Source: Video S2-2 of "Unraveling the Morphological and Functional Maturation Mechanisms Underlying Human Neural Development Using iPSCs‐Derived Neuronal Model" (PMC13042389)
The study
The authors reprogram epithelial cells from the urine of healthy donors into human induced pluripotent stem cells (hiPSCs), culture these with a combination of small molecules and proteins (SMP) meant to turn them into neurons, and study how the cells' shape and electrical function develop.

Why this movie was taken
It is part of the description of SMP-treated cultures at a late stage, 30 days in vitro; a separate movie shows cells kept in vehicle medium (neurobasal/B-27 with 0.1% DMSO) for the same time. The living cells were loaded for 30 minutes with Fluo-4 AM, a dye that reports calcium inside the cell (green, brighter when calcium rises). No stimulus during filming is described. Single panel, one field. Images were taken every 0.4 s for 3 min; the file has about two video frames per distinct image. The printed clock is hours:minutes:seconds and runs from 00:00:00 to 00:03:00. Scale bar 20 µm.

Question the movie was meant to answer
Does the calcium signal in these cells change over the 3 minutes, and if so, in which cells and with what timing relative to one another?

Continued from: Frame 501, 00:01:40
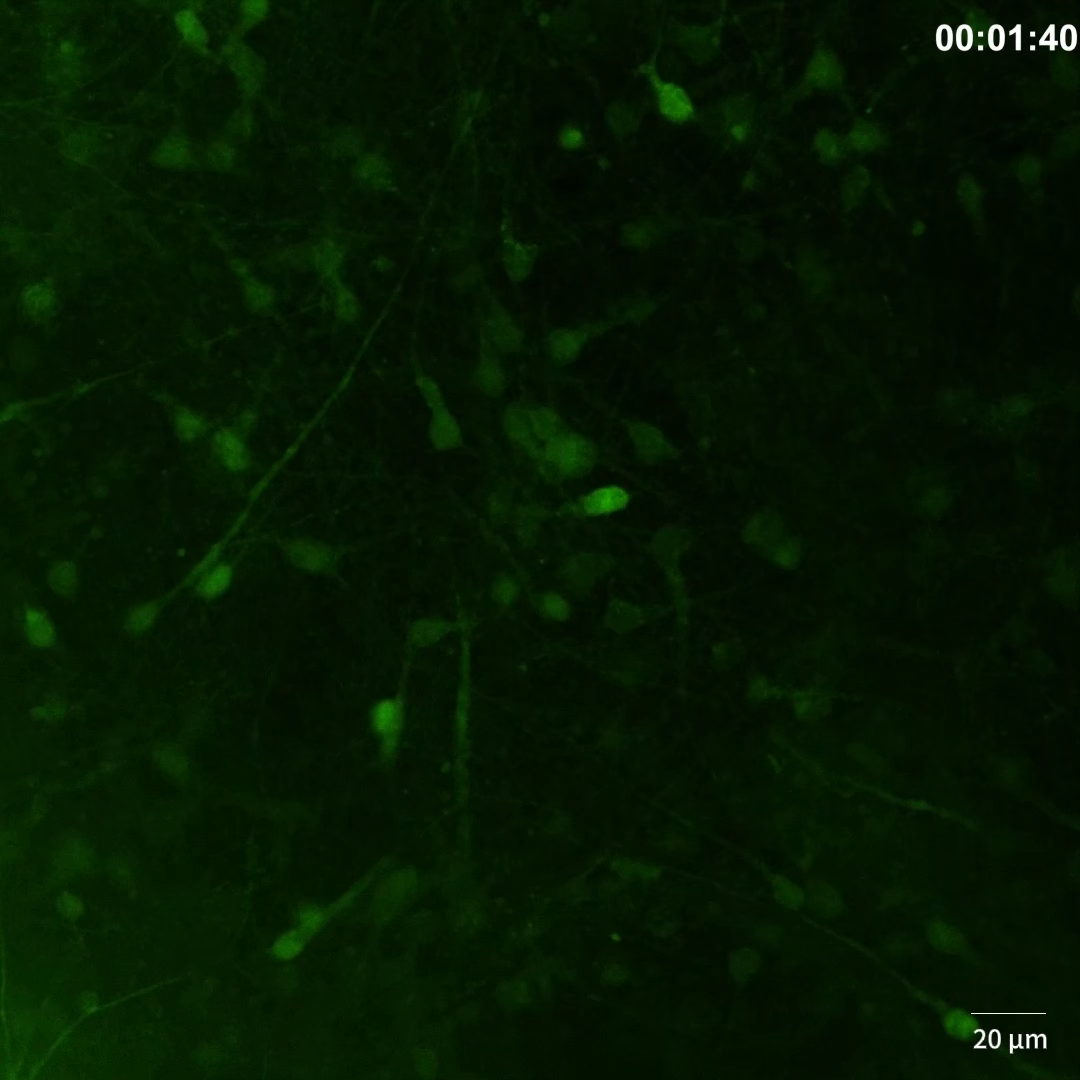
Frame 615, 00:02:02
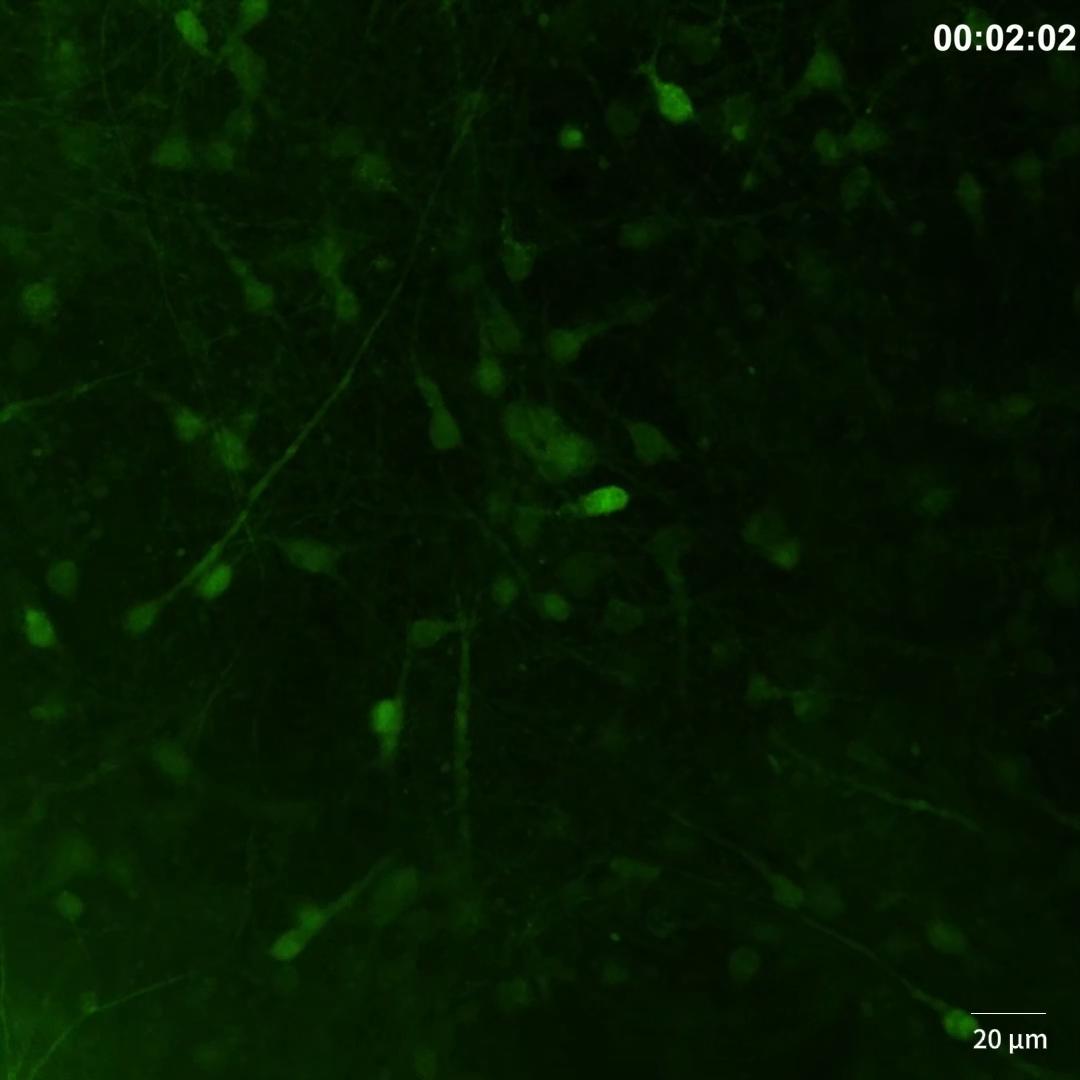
The central neuron slows again, jumping at about 1:44 and 1:59 with its tapered neurite lit and draining in between to a low near 1:57. The 14 s gap resembles the first cycles, but each rise is only about a quarter of the first, as expected if firing admits less calcium or if the load is cleared less fully. The neuron by the scale bar still oscillates and also rises near 1:58.

Near 1:55 to 1:57 several other cells start within about 2 s, among them the small soma beyond the cluster, a cell in the cluster, the round soma near the upper end of the long neurite and one far across the field. The small soma fires again by 2:02, while the cluster cell has faded.

Some cells stop returning to baseline. The soma beyond the spindle-shaped cell climbs to a raised level by about 1:50, and one beside the long neurite does so at 2:00. Repeated entry that outpaces clearance would produce this.

At about 2:01 a branched, thin neurite lights along more than 150 µm, crossing the lower part of the long one. It had shown no transient before, and its path differs from that of the earlier thin neurite, so it belongs to another cell. Calcium probably entered along it quickly, as during action potentials.

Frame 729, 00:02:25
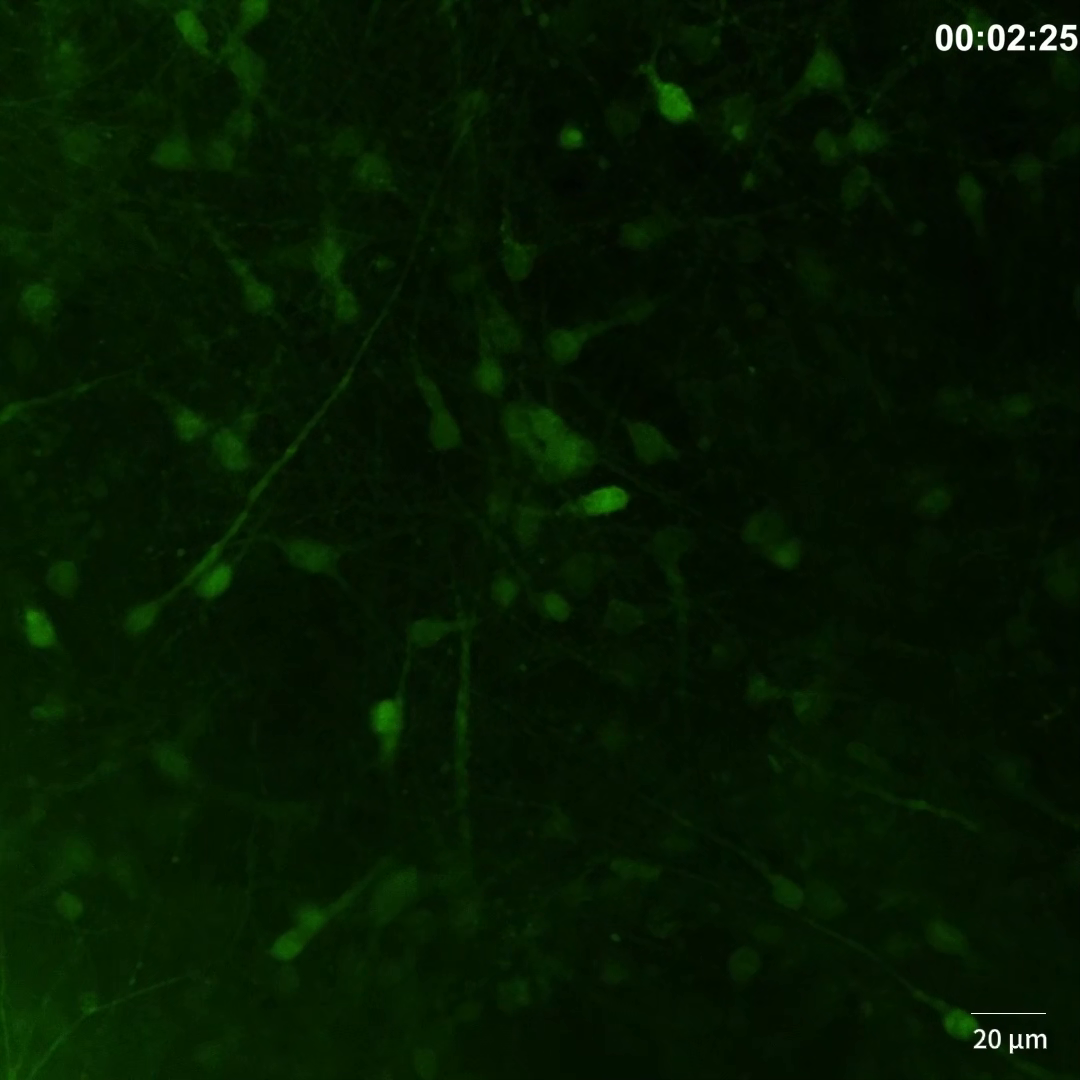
The central neuron's rhythm fades without stopping. Small rises come near 2:07, 2:15 and 2:24, some 7 to 9 s apart, but each is now under a tenth of the first. The neuron by the scale bar shows a similar damped ripple, so in both cells firing probably continues weakly, or each burst moves less calcium.

The branched neurite that lit at 2:02 has lost about half its signal by 2:06 and is back near baseline by about 2:13. Its load therefore lasted around 10 s, still fitting one brief episode of firing, although the soma it belongs to cannot be named.

The culture is not quiet. A cell in the cluster fires repeatedly from about 2:06, every 2 to 6 s, and its signal climbs until it hardly falls between events. A soma on the far side does the same, with its floor rising from about 2:16. The small soma beyond the cluster fires again near 2:13 and 2:24, and a soma near the long neurite, almost silent before, has its first clear transient at about 2:12. As two early oscillators weaken, other cells are becoming more active and holding calcium high, which probably reflects entry repeating faster than pumps can clear it. Their starts are spread over the whole interval, so there is no shared burst.

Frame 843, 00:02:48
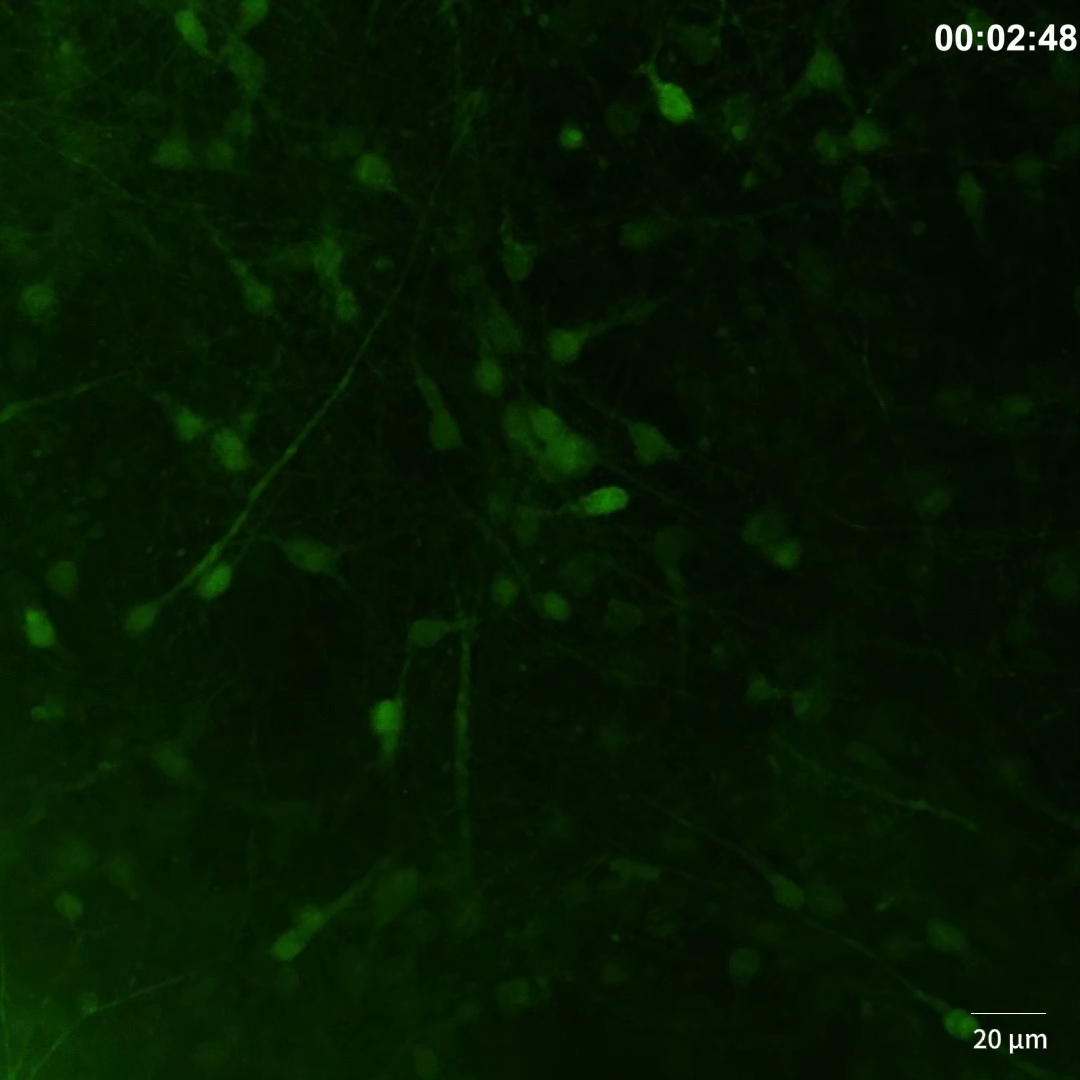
A round soma near the upper end of the long neurite raises its calcium and keeps it up. It had already fired brief transients, including one near 1:17, but at about 2:31 it steps up within roughly a second and then stays bright through 2:48 with small ripples several seconds apart. The ripples suggest repeated firing that keeps reloading the cell, although slower store release with store-operated entry could add to it. A neighbouring soma steps up within seconds, at about 2:25 and again near 2:31, and also stays raised, and a cell in the cluster has settled onto a high, nearly flat level. Step-like rises in single cells are not what focus drift would produce.

The central neuron still cycles faintly, with small rises near 2:26, 2:37 and 2:45, 8 to 12 s apart, on a falling level. Its pacemaker may therefore still run while each burst moves much less calcium, though some bleaching adds to the slow fall.

The small soma just beyond the cluster fires several times and its lows keep rising, while a soma at the far edge of the culture, silent until now, fires at about 2:37. These differing time courses favour activity set mostly cell by cell over a shared burst.

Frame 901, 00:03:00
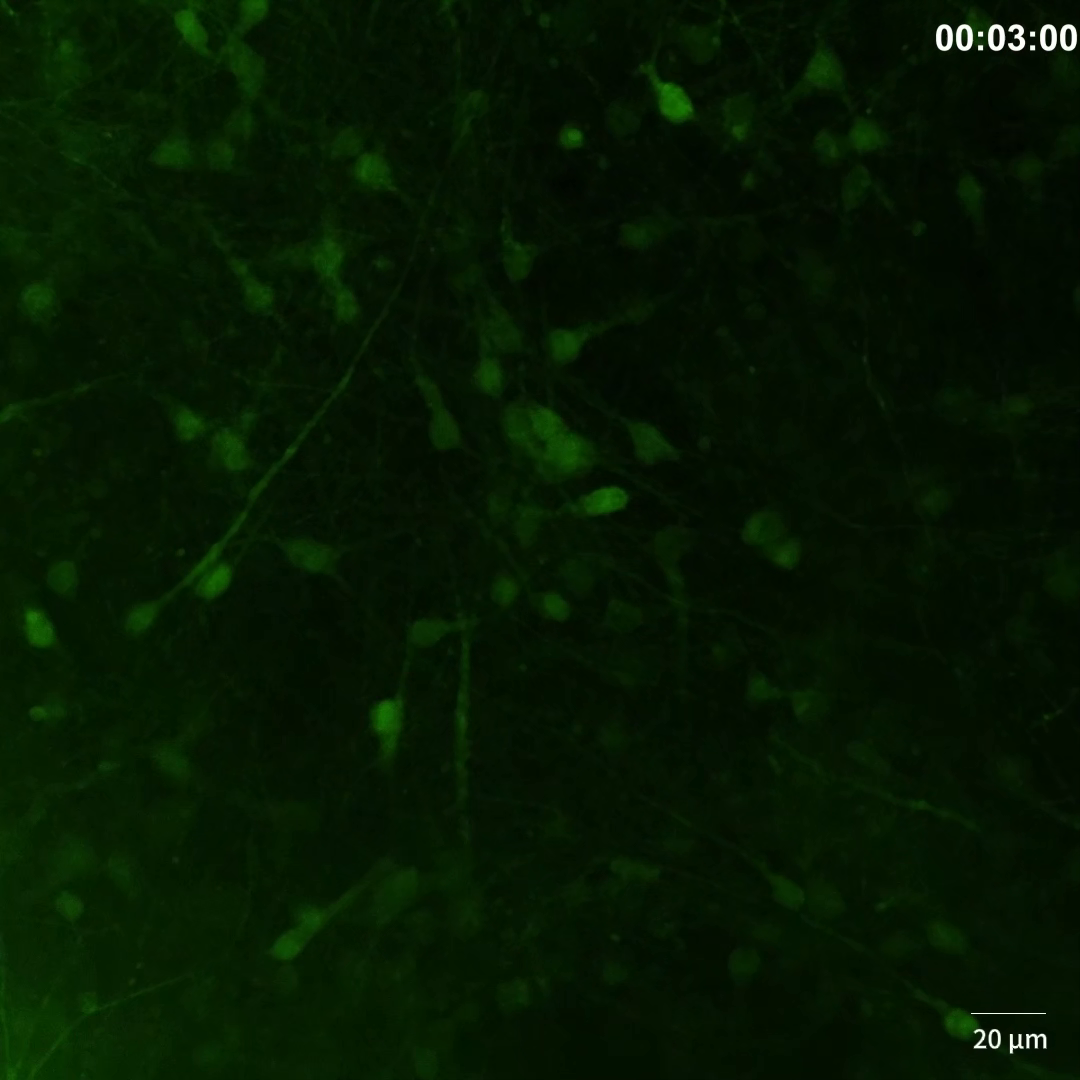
The culture ends with fewer large transients but is not silent. After its last faint rise near 2:45, the central neuron drains smoothly to 3:00 with no further jump, ending at about the level of its first low. Its soma still outshines most neighbours, so extra dye probably contributes to its brightness, and bleaching could add to the decline.

The round soma near the upper end of the long neurite stays bright, so its raised calcium has lasted about 29 s. The cluster cell and several others also remain high. Sustained repetitive entry, or slow store release, fits this better than a single burst. Elsewhere single cells still fire: the round soma near the cluster at about 2:54, one beside the long neurite fading from a transient that began near 2:48, and two far apart just before 3:00.

Over the 3 minutes, this movie shows spontaneous activity in many cells: two clear long-lasting oscillators that dampen, brief transients in many others, and several cells that move from separate transients to a lasting high level. No burst was shared across the network. The wiring may be sparse or weakly coupled, but testing that would need electrical recording or synaptic blockers.

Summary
Neurons keep cytosolic calcium low by pumping it out or into the ER; firing lets calcium in through voltage-gated channels, and store release can add more. Fluo-4 reports the resulting calcium, not voltage. In this 30-day culture about half of the distinguishable somata and neurite segments show at least one transient. The brightest, an oval central neuron, jumped near 7, 19, 34, 44, 54 and 63 s and kept cycling every 6 to 15 s, with rises shrinking to under a tenth of the first after 2:05 and last faintly seen near 2:45. The neuron by the scale bar is a second oscillator, with about 15 clear rises that also dampen. A bipolar neuron with a long thin neurite fired early and faded. Other cells did the reverse: brief transients came closer together until calcium stayed high, at about 0:45 in one round soma and between about 1:50 and 2:35 in several others. The field as a whole lost only about 6% of its brightness, so bleaching or drift cannot explain these opposite, step-like changes.

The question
Yes, calcium changes in many cells over the 3 minutes, mostly each with its own timing. The central neuron shows it best: 00:34 is a jump between lows near 32 s and 43 s. The small soma beyond the cluster, dim early, fires near 0:49, 1:17, 1:31 and 1:56 and ends raised. Loose groupings appear, the clearest being 0:46 to 0:50 and 1:13 to 1:17, when nine or ten of 24 measured active cells start within about 3 s. Across those cells starts cluster slightly more than chance, but the largest groupings are no larger than chance would give. The authors' legend describes synchronous activity across developing networks; this field supports at most weak, partial coordination, and no network-wide burst. The vehicle movie shows larger, flatter cells with slow drifts and almost no such transients, so the fast, repeated activity accompanies the SMP-treated cells. In human networks from dissociated cerebral organoids, activity was also mostly unsynchronised at first, with synchronised bursts reported later (PMC6739638).

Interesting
First, eight of the 24 cells end 17 to 50% above their early baseline, several after transients that come closer together and fuse, while both early oscillators flatten. This could be cells becoming more active and failing to clear each load, or stress from the dye and light, since imaging light can be toxic to neurons in common media (PMC7642238). I am confident of the change, not of its cause. Repeating the recording with less light, or with tetrodotoxin and calcium-channel blockers, would separate these.

Second, the central neuron and the neuron by the scale bar, about 170 µm apart, may be partly in step. All eleven clear central rises fall within 3 s of a rise in the other, and seven within about 1 s, more than expected by chance for this pair. However, neither cell always leads, the pair was picked from many, and two similar rhythms can drift into step. Confidence is low to moderate. Paired patch recording, or silencing one cell, would test it.

Third, firing reveals whole arbors. When a soma jumps, its neurites light along more than 100 µm within about a second and usually dim before the soma. This fits action-potential-driven entry with faster clearance in thin processes better than a slow wave from ER stores. I am fairly sure of the pattern; faster imaging and sodium-channel block would test the mechanism.

